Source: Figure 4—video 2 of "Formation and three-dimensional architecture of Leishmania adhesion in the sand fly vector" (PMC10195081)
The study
The authors use volume electron microscopy to examine the attached form (haptomonad) of the parasite Leishmania mexicana in the sand fly gut, and light microscopy of cultured cells to follow how swimming promastigotes become attached haptomonad-like cells on a surface.

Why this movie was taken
It is part of the time-lapse description of cells meeting glass in culture. Log-phase promastigotes were kept in a glass-bottom dish for 12 h, the dish was washed five times with fresh M199 medium, and cells about to adhere were filmed on a Zeiss LSM 880 with a 63× objective at 28 °C with 5% CO2. No drug treatment or genetic change is mentioned for this movie. It is a single greyscale panel, apparently transmitted light with no fluorescent marker, showing one cell with a cell body and one long flagellum. It covers about 8 min, played at 30× speed; about 311 distinct frames suggests roughly 1.5 s per frame (our estimate). No clock is visible in the supplied frames. Scale bar 5 µm.

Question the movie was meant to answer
What do the flagellum, its surface and the cell body do over several minutes when the cell is at the glass?

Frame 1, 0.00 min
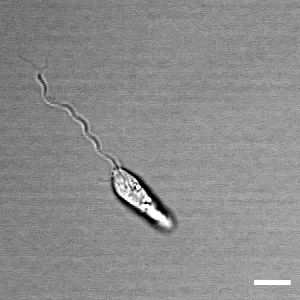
This is a single *Leishmania mexicana* promastigote, the swimming form that lives in the sand fly gut. Its one flagellum emerges from a pocket at the anterior end of the cell body and is built on a motile axoneme with a paraflagellar rod alongside. In free-swimming promastigotes, bending waves usually start at the flagellar tip and travel toward the body, pulling the cell flagellum-first. In the fly, haptomonads instead anchor to the gut lining through a short, modified flagellum with an attachment plaque. The movie asks how a long motile flagellum and its membrane behave as a cell begins to commit to a surface, here glass.

The cell is still promastigote-like: the body is elongated, about 11 µm, and the flagellum is longer than the body, so shortening into the haptomonad form is not evident. The flagellum holds several shallow bends and is sharp along most of its length, which suggests it lies near the glass, whereas the blurred posterior end is probably tilted away. Beyond the distal end, very thin, faint strands extend a few micrometres, with a hint of a fork. They are probably membrane protrusions touching the surface, though a thinned or out-of-focus flagellar tip is possible. One frame cannot tell whether the flagellum is beating or already stuck.

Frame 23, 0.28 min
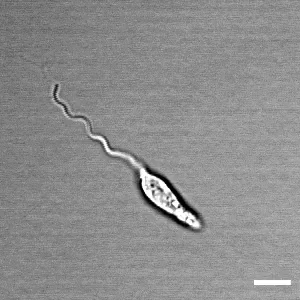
The flagellum is still motile, but something seems to restrain it at its distal end. Its bends change in every frame, so the axoneme is active, yet for roughly the first 11 s the tip stays within about a micrometre of one spot and the body only rocks. Then, by 0.23 min, the tip swings out and hooks back, and by 0.28 min the whole cell has moved about 3 µm backward. The faint strands stay in nearly the same place on the glass while the tip moves away, which makes my earlier alternative of a thinned flagellar tip unlikely.

They are probably thin membrane threads stuck to the glass. At 0.23 and 0.26 min a strand runs from the fork back to the distal flagellum, and it is only faint at 0.28 min, so they probably still tether the cell. The retreat could reflect slack in a tether, a reversed beat or fluid drift. Wave direction is unresolved: free-swimming *Leishmania* beats at about 20 to 25 Hz (PMC7595685), so each scanned frame may span many beats and its bends mix shape with time. The posterior end is now sharper and the flagellar base softer, so the body has probably tilted, with no sign yet of stable attachment.

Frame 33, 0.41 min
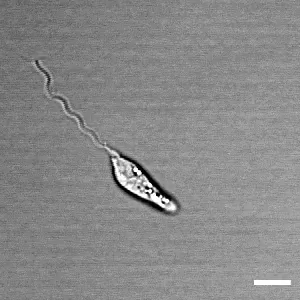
The cell now pulls itself forward, flagellum first, undoing its earlier retreat. The tip and body both advance about 4 µm in roughly 8 s, while the flagellar bends keep changing shape. This averages about 0.5 µm/s, far below the mean of about 18 µm/s measured for free-swimming procyclic promastigotes (PMC8238501), so drag or tethering at the glass probably holds the cell back. Between 0.31 and 0.36 min the thin thread again joins the tip to the forked strands, and it shortens as the tip reaches the fork. This favours a live membrane tether over abandoned debris. The thread may be reeling in or simply going slack as the axoneme pulls forward.

A tiny spur appears near the flagellar base at 0.39 and 0.41 min. It is possibly another membrane protrusion, though flagellar motion during the scan could mimic it. The refractile granules shift within the body outline, probably because the cell rolls or tilts. It is still not firmly attached.

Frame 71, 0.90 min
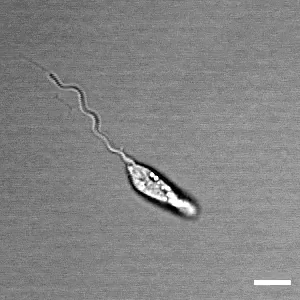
The cell behaves as if leashed to the glass, now apparently at both ends: its axoneme keeps beating, but the parasite shuttles back and forth instead of swimming away. The tip advances slightly by 0.57 min, slips back about 5 µm by 0.72 min, with the body following by about 3 µm, then partly recovers, ending roughly 2.5 µm behind its 0.41 min position. As it retreats, the membrane thread beyond the tip lengthens again into an almost straight line of about 4 to 6 µm, while its far end stays nearly fixed on the glass. This strengthens the tether reading: the thread is probably anchored distally and pays out or stretches with the moving tip.

Another faint thread trails from the posterior end at 0.46 and 0.54 min, about 5 to 6 µm long and visible when the rear is in focus. Body membrane may therefore also stick to the glass, and a pull from behind becomes a possible cause of the slips.

The spur reappears about 2 µm from the flagellar pocket through changing bends, so it is more likely a real membrane protrusion than the scan effect I considered. Another faint strand lies beside the distal flagellum at 0.90 min, possibly membrane left on the glass. The flagellum shows no obvious shortening, and the body still rocks and tilts, so firm attachment has not begun.

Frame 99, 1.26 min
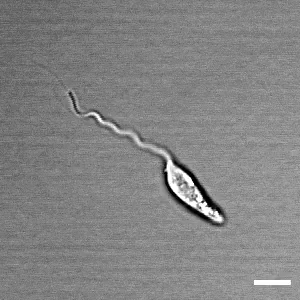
The parasite slips backward again while still beating, and its leading thread lengthens beyond the withdrawing tip. Little net travel occurs until about 1.08 min; by 1.26 min the tip has retreated about 3.5 µm and the anterior body has swung about 5 µm sideways, mostly after 1.15 min. The thread's far end holds nearly the same place on the glass through 1.15 min, then becomes too faint to place. This again fits a distally anchored membrane tether, but the thread is bowed at 1.26 min, so it is probably not pulled tight, or it touches the glass along its length.

At 1.14 min a straight thread about 5 µm long again trails from the posterior end, just before the retreat, which runs roughly along its line. A pull from behind could contribute, although a reversed beat would move the cell the same way.

The distal flagellum stays sharp while its proximal part blurs and the posterior body sharpens, so the cell has probably pivoted. The granules rearrange within a narrower outline, consistent with rolling. Base-to-tip distance remains about 16 µm, giving no evidence of shortening. The flagellar spur is no longer clear; a tiny point at the anterior body margin may be the pocket lip instead.

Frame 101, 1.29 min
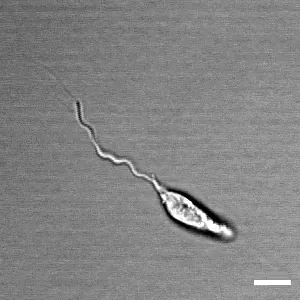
The parasite slips back once more, and the tether seems to lose its slack. In this single frame step (about 1.5 s) the flagellar tip retreats roughly 1.5 to 2 µm, and the thread beyond it changes from bowed to nearly straight. That fits a membrane thread being drawn taut against a distal anchor, although its far end is too faint to prove that it held still.

The anterior body moves further, about 4 µm, than the posterior end, about 2 µm, so the cell turns as it retreats. The proximal flagellum is now sharp while the posterior end blurs, so the anterior has probably tipped down toward the glass. The spur is clear again about 2 µm from the flagellar base, alongside the point on the anterior body margin. They are therefore separate structures, and the spur's earlier loss was probably due to defocus or rolling. Base-to-tip distance is still about 16 µm and the bends have changed, so the flagellum remains motile and unshortened.

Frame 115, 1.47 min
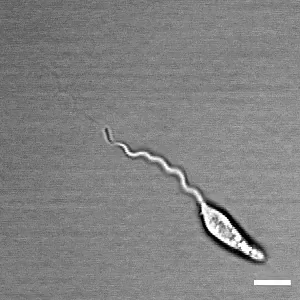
The parasite retreats another 5 to 6 µm while its flagellum keeps beating, and the leading tether does not stop it. The tip drops back about 1.5 µm by 1.32 min and nearly holds there through 1.38 min while the body rocks. Tip and body then slip back together by about 3 to 3.5 µm by 1.45 min, and the body drifts a little further by 1.47 min. A thread of at least 3 µm is again visible behind the cell at 1.44 min, on the side toward which it slides, so a pull from the rear remains possible.

Strands can be followed about 9 µm beyond the tip at 1.38 min, with their far end roughly where it was. The apparent tightening at 1.29 min was therefore not a limit: the thread probably stretches, draws in more flagellar membrane, or is laid down on the glass as the tip retreats. Side strands from 1.35 min and a kinked path at 1.45 min favour adhesion at several points along the thread. It fades by 1.47 min, so detachment cannot be excluded.

The distal 2 µm of flagellum sits at a different focal height, and base-to-tip distance remains about 16 µm. The spur is lost again, but the pocket-margin point persists.

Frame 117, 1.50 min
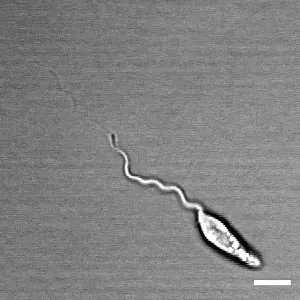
The thread is still on the glass, so its fading at 1.47 min was probably a loss of contrast rather than detachment. It can now be followed, with a faint stretch partway, about 12 to 13 µm from the flagellar tip. That is longer than at 1.38 min, roughly matching the tip's retreat since then. The tip slips back another 1.3 µm, yet the thread stays curved and kinked. A free membrane tether pulled from one distant anchor should straighten, so this one probably sticks to the glass along its length, with membrane laid down or drawn out as the tip retreats.

The axoneme is still active: a sharper bend forms in the distal flagellum while the body moves about 1 µm, mostly sideways. Base-to-tip distance stays near 16 µm, its slight decrease explained by deeper bending rather than shortening. The point on the pocket margin is no longer visible, possibly because the cell rolled. Neither flagellum nor body is firmly attached.

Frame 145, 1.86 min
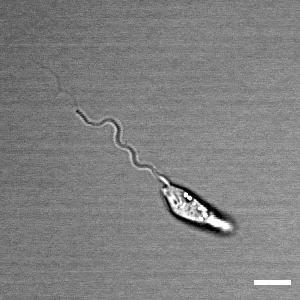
The parasite pulls itself forward again, and its flagellum returns along the thread it left behind. The tip nearly holds its place until 1.61 min while the body swings. Tip and body then advance about 6 µm in some 15 s, close to the slow speed of the earlier forward phase. The remaining thread keeps its kinks in the same places as the tip reaches a former bend. This strengthens the case for adhesion along its length: a free tether being reeled in should shift or straighten. Whether the covered stretch is reabsorbed into the flagellar membrane or simply overlain is unclear.

From the tip toward the base, most of the flagellum takes on the dark contrast first confined to its distal end. More of it may now lie level with the glass, though focal drift could contribute. Its bends still change, and base-to-tip distance stays near 16 µm, so closer contact has not stopped or shortened it. The pocket-margin point and flagellar spur both reappear during this interval, supporting rolling or defocus rather than loss.

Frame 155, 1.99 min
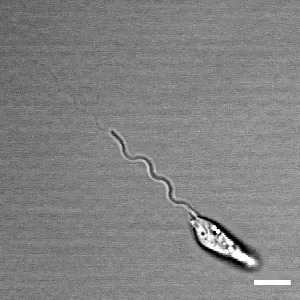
The parasite slips back again, losing about 5.5 µm and nearly all its recent advance, and its thread proves not to move with the flagellum. At 1.88 min a deep bend forms near the flagellar base: the tip retreats about 2.5 µm while the body hardly moves, so base-to-tip distance falls to about 14 µm. One frame later the bend has gone and the tip has swung about 4 µm sideways, off the thread. The thread stays on its old line with no visible link to the tip, which returns beside it by 1.95 min. A tether under tension should have swung with the tip, so this strengthens the case for membrane stuck along the glass; a link too faint to see remains possible.

In other studies, *Leishmania* reorients with large base-to-tip bends, so this was probably such a beat, though wave direction is unresolved here. Base-to-tip distance recovers to about 16 µm, so the shortening was only bending. Neither tip nor body is firmly attached.

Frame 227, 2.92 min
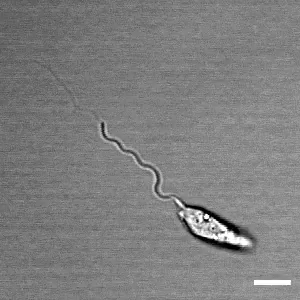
The parasite now stays almost in place while still beating, and part of its leading thread abruptly lets go. After one brief hooked slip at 2.01 min it regains about 2.5 µm by 2.14 min; from then on its tip wanders within about 3 µm and its body within about 2 µm, compared with the earlier 5 to 6 µm excursions. One bright granule keeps much the same position in the body from 2.14 min, suggesting the cell rolls less. More contact with the glass is possible, as is a temporarily balanced beat.

The thread keeps its kinks through 2.76 min, even while the tip backs off by about 1.5 µm near 2.71 min. At 2.79 min, a single frame step of about 1.5 s later and with the tip nearly where it was, the middle stretch is smooth and cuts across a former kink, though a bend nearer the tip remains. So sudden a change without tip movement fits an adhesion point giving way, with tension straightening the freed thread. Attachment is probably patchy rather than continuous along the thread, and a mechanical link to the flagellum is again likely. The tip slips back about 1.7 µm only afterwards, by 2.92 min.

A deep bend near the base accompanies the body's pivot, and base-to-tip distance remains about 16 µm, so the flagellum is neither immobilised nor evidently shortened.

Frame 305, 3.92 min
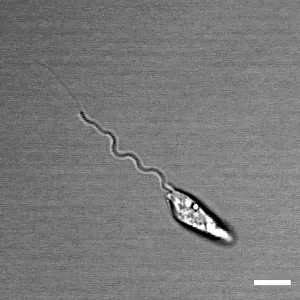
The parasite still swims against its restraint, creeping forward and then jumping ahead as its thread loses another corner, without escaping. The tip advances about 2.4 µm by 3.42 min, gives back nearly 2 µm by 3.59 min, then recovers. Between 3.77 and 3.82 min, about 3 s, tip and body step forward about 2.5 µm; they then give a little back, ending about 3 µm ahead, far slower on average than the earlier forward runs. The bends differ in every frame, so the axoneme is still active.

The thread holds its corner near the tip, at almost the same place, through 3.77 min. During the jump the corner vanishes, the tip leaves the old path, and by 3.92 min the remaining thread is nearly straight, its far end close to where it was. Because the thread straightened as the tip advanced, retreat did not simply stretch it. Probably another contact let go and the freed membrane shortened under tension, perhaps drawn back into the flagellum; the coincident jump suggests that contact had been holding the cell, although a strong forward beat could instead have torn it free.

The bright granule keeps its place, so the cell rolls little. The flagellum's dark contrast now reaches closer to the pocket, so its base may lie nearer the glass, or focus has drifted. Base-to-tip distance remains about 16 µm, with no evident shortening.

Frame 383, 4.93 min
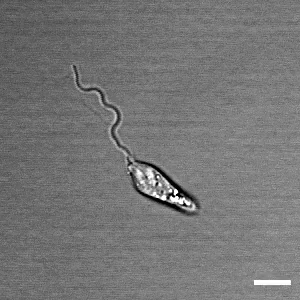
The parasite gains ground while its old leading tether comes away in steps, and its posterior thread is clear again. The tip advances to 4.26 min, slips back about 3 µm by 4.43 min, then recovers; tip and body end roughly 6 µm ahead. At 3.97 min the leading thread's far end, fixed on the glass until 3.95 min, disappears, and the thread now ends about 3 µm nearer the tip, where it holds through 4.28 min. By 4.39 to 4.57 min only a stub of about 3 µm is left, ending elsewhere, and no thread clearly leads the tip by 4.93 min. Its contacts have probably let go one after another, though fading remains possible. By then a faint strand lies beside the flagellum, near its recent path, probably membrane left on the glass.

From 4.54 min the posterior body sharpens, and from 4.59 min the tracked granule is lost, so the cell has probably rolled and lowered its rear. A straight thread trails from the posterior end from 4.54 min and can be followed for about 9 µm at 4.76 min, along the body's earlier path. It resembles the posterior threads seen in the first two minutes, so contact behind the body probably persists or recurs and shows only when the rear is in focus. Changing bends explain a base-to-tip distance of 14 to 15 µm, so firm attachment is still absent.

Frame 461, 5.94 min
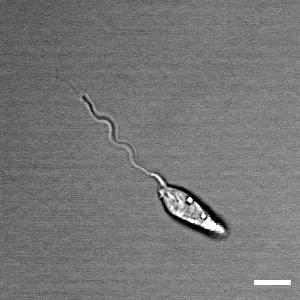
The parasite loses its recent gain: it first beats nearly on the spot, then slides backward with a thread leading from its flagellar tip again. The body stays within a micrometre or two through 5.60 min while the tip hooks and swings. Tip and body then retreat together by about 5 µm by 5.94 min, roughly 3 µm of it within about 3 s near 5.8 min. A thin, kinked thread of about 5 µm now extends beyond the tip, its far end close to where the tip lay at 5.43 to 5.60 min. The tip probably made a new contact there and drew out membrane as it withdrew. That end also lies within about 1 µm of where the old thread ended at 3.97 to 4.28 min, so a surviving inner contact is an alternative. The original outermost contact, more than 3 µm farther out, stays bare now that the flagellum has uncovered it, which supports its release.

The posterior thread is still there at 5.26 and 5.34 min, when it reaches about 8 µm. From about 5.4 min the posterior end blurs and two round granules come into view, so the rear has probably lifted; the thread's disappearance then may mean loss of focus rather than detachment. The granules keep their places, so the cell rolls little. Base-to-tip distance returns to about 16 µm, confirming that bending explained the earlier decrease.

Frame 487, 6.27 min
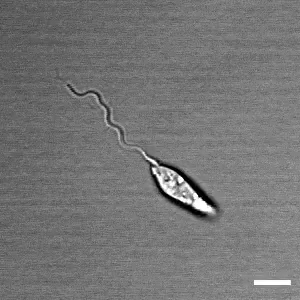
The parasite pulls itself back toward the contact its tip had just left, and the thread ahead of it shortens. Until 6.15 min the body mostly pivots while the tip creeps forward by less than 1 µm. The body then lunges about 2.5 µm by 6.22 min, crowding the flagellum into deeper bends with a hooked tip, and the tip follows by 6.27 min. Both end close to 3 µm ahead.

The thread's far end stays put and keeps its small kink, while the visible length halves from about 5 to 2.5 µm, much as the tip advances. This strengthens my view that the tip's recent contact survives as an anchor. The body leads the tip here, so reeling in of the thread is unlikely to be the main drive; the beat probably pushes the cell forward while membrane is overlain or reabsorbed.

The two round granules become harder to follow after 6.10 min, so the cell probably rolls or tilts again. Base-to-tip distance dips to about 15 µm and recovers to 16 µm, leaving the flagellum motile and unshortened.

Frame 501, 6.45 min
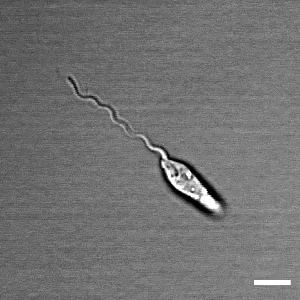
The parasite stays close to its contact, rocking back and forth while the distal flagellum seems better held than the body. Tip and body step forward about 1.5 µm by 6.30 min, slip back about 1 µm by 6.34 min and recover by 6.39 min. The body then slides back about 2 µm by 6.45 min while the tip gives up less than 1 µm. The flagellar bends become shallower and base-to-tip distance rises to about 17 µm, so the flagellum is drawn straighter. Resistance near the tip is probably at work, although a smaller-amplitude beat would look similar.

The short thread's far end stays in place throughout, supporting the surviving anchor. The rear sharpens at 6.30 to 6.34 min, showing a cluster of granules, and a faint thread may trail from it at about 6.35 to 6.37 min before it blurs again. The body therefore dips and lifts, and contact behind it cannot be ruled out. The pocket-margin point is clear at 6.39 to 6.43 min and fades by 6.45 min, again consistent with rolling. The bends still change, so the axoneme remains active, and the flagellum has not shortened.

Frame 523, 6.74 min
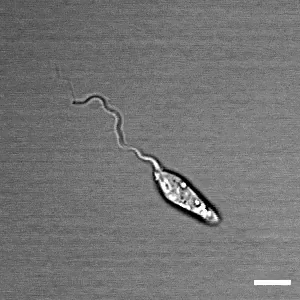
The tethered parasite loses hold of its position again, and this time the thread follows the flagellar tip. The tip slips back about 2.5 µm by 6.54 min, mostly recovers by 6.59 min as the body pivots, then falls back again by 6.65 min. By 6.74 min it has swung a further 2 µm or so, hooking sharply aside.

A thread of about 6 µm now runs from the displaced tip, turns near where the tip lay at 6.45 min, and kinks on toward its old far end. Unlike at 1.99 min, a link to the tip is visible. Its near stretch has probably been newly drawn from the flagellar membrane, while patchy contacts pin the older part to the glass.

The proximal flagellum blurs at 6.65 min and is sharp again by 6.68 min, so it probably lifted briefly. At 6.74 min the rear sharpens, revealing its granules, as the body tilts down. Deeper bends bring base-to-tip distance to about 15 µm, so the flagellum is still motile, without evidence of true shortening.

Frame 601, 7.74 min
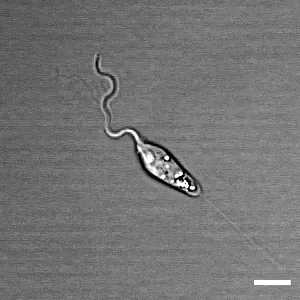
The parasite makes net headway of about 5 µm, but only after repeated slips, and a thread again trails from its posterior end. Tip and body lunge forward by 6.90 min, mostly in a single frame step at 6.86 min, lose that gain by 7.07 min and drift further back, then advance strongly after 7.41 min. By 7.74 min the tip has swung 4 to 5 µm sideways, clear of the old leading thread. That thread stays on the glass with its far end in place, so the old contact no longer visibly holds the tip. A side strand also keeps its place as the flagellum slides past between 7.41 and 7.57 min, favouring membrane left on the glass.

Short stretches of the posterior thread show at 6.86 and 7.22 min, both behind an advanced and a retreated body, and by 7.74 min it is straight and about 15 µm long. Its end lies within about 2 µm of the farthest point the rear reached, near 1.6 min, so it may mark an old contact from that time. This supports a lasting posterior tether seen only when the rear is in focus, although no frame shows its anchor directly. Deep bends bring base-to-tip distance to about 13 µm, so the flagellum remains motile, with neither true shortening nor firm attachment shown.

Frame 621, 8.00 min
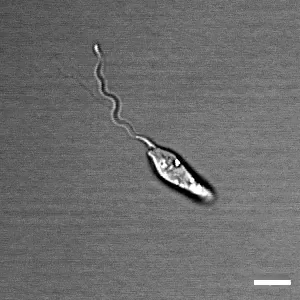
The parasite ends the movie still motile and uncommitted to the glass, having again slipped backward. Its flagellar tip swings 4 to 5 µm sideways onto the old leading thread by 7.78 min, swings off again by 7.83 min, and returns to near its far end at 7.92 min before leaving once more. The thread stays put, so neither brief meeting visibly recaptured the tip. The body nearly holds its place through 7.91 min, then slides back about 2 µm by 7.96 min. The distal tip changes contrast at 8.00 min, probably because it has lifted.

Only a stub of the posterior thread remains clear at 7.78 min, and it vanishes as the rear blurs, so tilting out of focus or detachment could explain its loss. The late slip runs roughly along its earlier line, so it might still be pulling, but a reversed beat would look the same. Base-to-tip distance recovers to about 16 µm, confirming that bending caused the earlier drop. Over these 8 min, patchy contacts form and some probably let go at both ends of the cell, while the axoneme keeps beating; neither flagellar shortening nor stable haptomonad-like attachment is seen.

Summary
A *Leishmania mexicana* promastigote meets glass with an actively beating axoneme and a surface that appears to stick through thin threads at both ends, probably membrane. Beating drives the cell, while patchy contacts and drag probably restrain it, so it shuttles instead of swimming away. It retreats (0.28 min), recovers (0.41 min), then falls back repeatedly by 1.50 min as a thread ahead of the tip lengthens to about 12 to 13 µm. It advances about 6 µm by 1.86 min and loses most of that by 1.99 min, when the tip swings off a thread that stays put. Contacts probably let go abruptly at 2.79 min, at 3.79 to 3.82 min as the cell jumps forward, and at 3.97 min, when the original far end is lost. A new or surviving inner contact anchors a thread from about 5.8 min, but by 7.74 min the tip has swung clear. A thread trails from the posterior end from 0.46 min onward whenever the rear is well focused, and reaches about 15 µm at 7.74 min. At 8.00 min the flagellar base lies only 5 to 6 µm from its starting place.

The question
The movie answers this partly. The flagellum keeps changing its bends throughout; base-to-tip distance dips to about 13 µm when bends deepen (7.74 min) but returns to about 16 µm (8.00 min), so shortening is not evident. Frames 1.5 s apart cannot resolve the beat. Thin threads on the glass are drawn out, shorten, straighten suddenly and are sometimes left behind. The body rocks, rolls and tilts without clearly changing form. This fits the surface probing or first local adhesion that open a five-stage attachment sequence (PMC13416946). In this study's 9 h movie of another cell, the flagellum is still long after about 2.7 h, so shortening within 8 min was not expected. Stable attachment and plaque formation are not shown, and transmitted light cannot establish thread composition or contact height.

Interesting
1. The flagellum appears to leave material on the glass. Threads keep their kinks while the tip moves away (1.99, 7.74 min), then lose a kink within one frame (2.79 min), which suggests patchy adhesion before a plaque forms. I am fairly confident that they stick, less so that they are membrane; secreted filamentous proteophosphoglycan (PMC10500826) is another candidate. A membrane dye and an anti-phosphoglycan label with TIRF, then correlative electron microscopy, would tell.

2. The cell body may adhere too. A thread lies behind it at 0.46, 1.14, 1.44, 4.76, 5.34 and 7.74 min, so early stickiness may not be confined to the flagellum. I am fairly confident in the thread, less in its anchor or membrane origin. Separately labelling flagellar and body membranes would show its source.

3. The parasite repeatedly slips backward while beating. Reversed waves, recoil of the posterior thread or fluid drift could each do this; the larger slips run roughly along that thread's line, but also along the body axis, so direction alone cannot decide. Imaging at 100 frames per second or more with tracer beads would resolve wave direction and flow, and laser-cutting the posterior thread would test for tension.

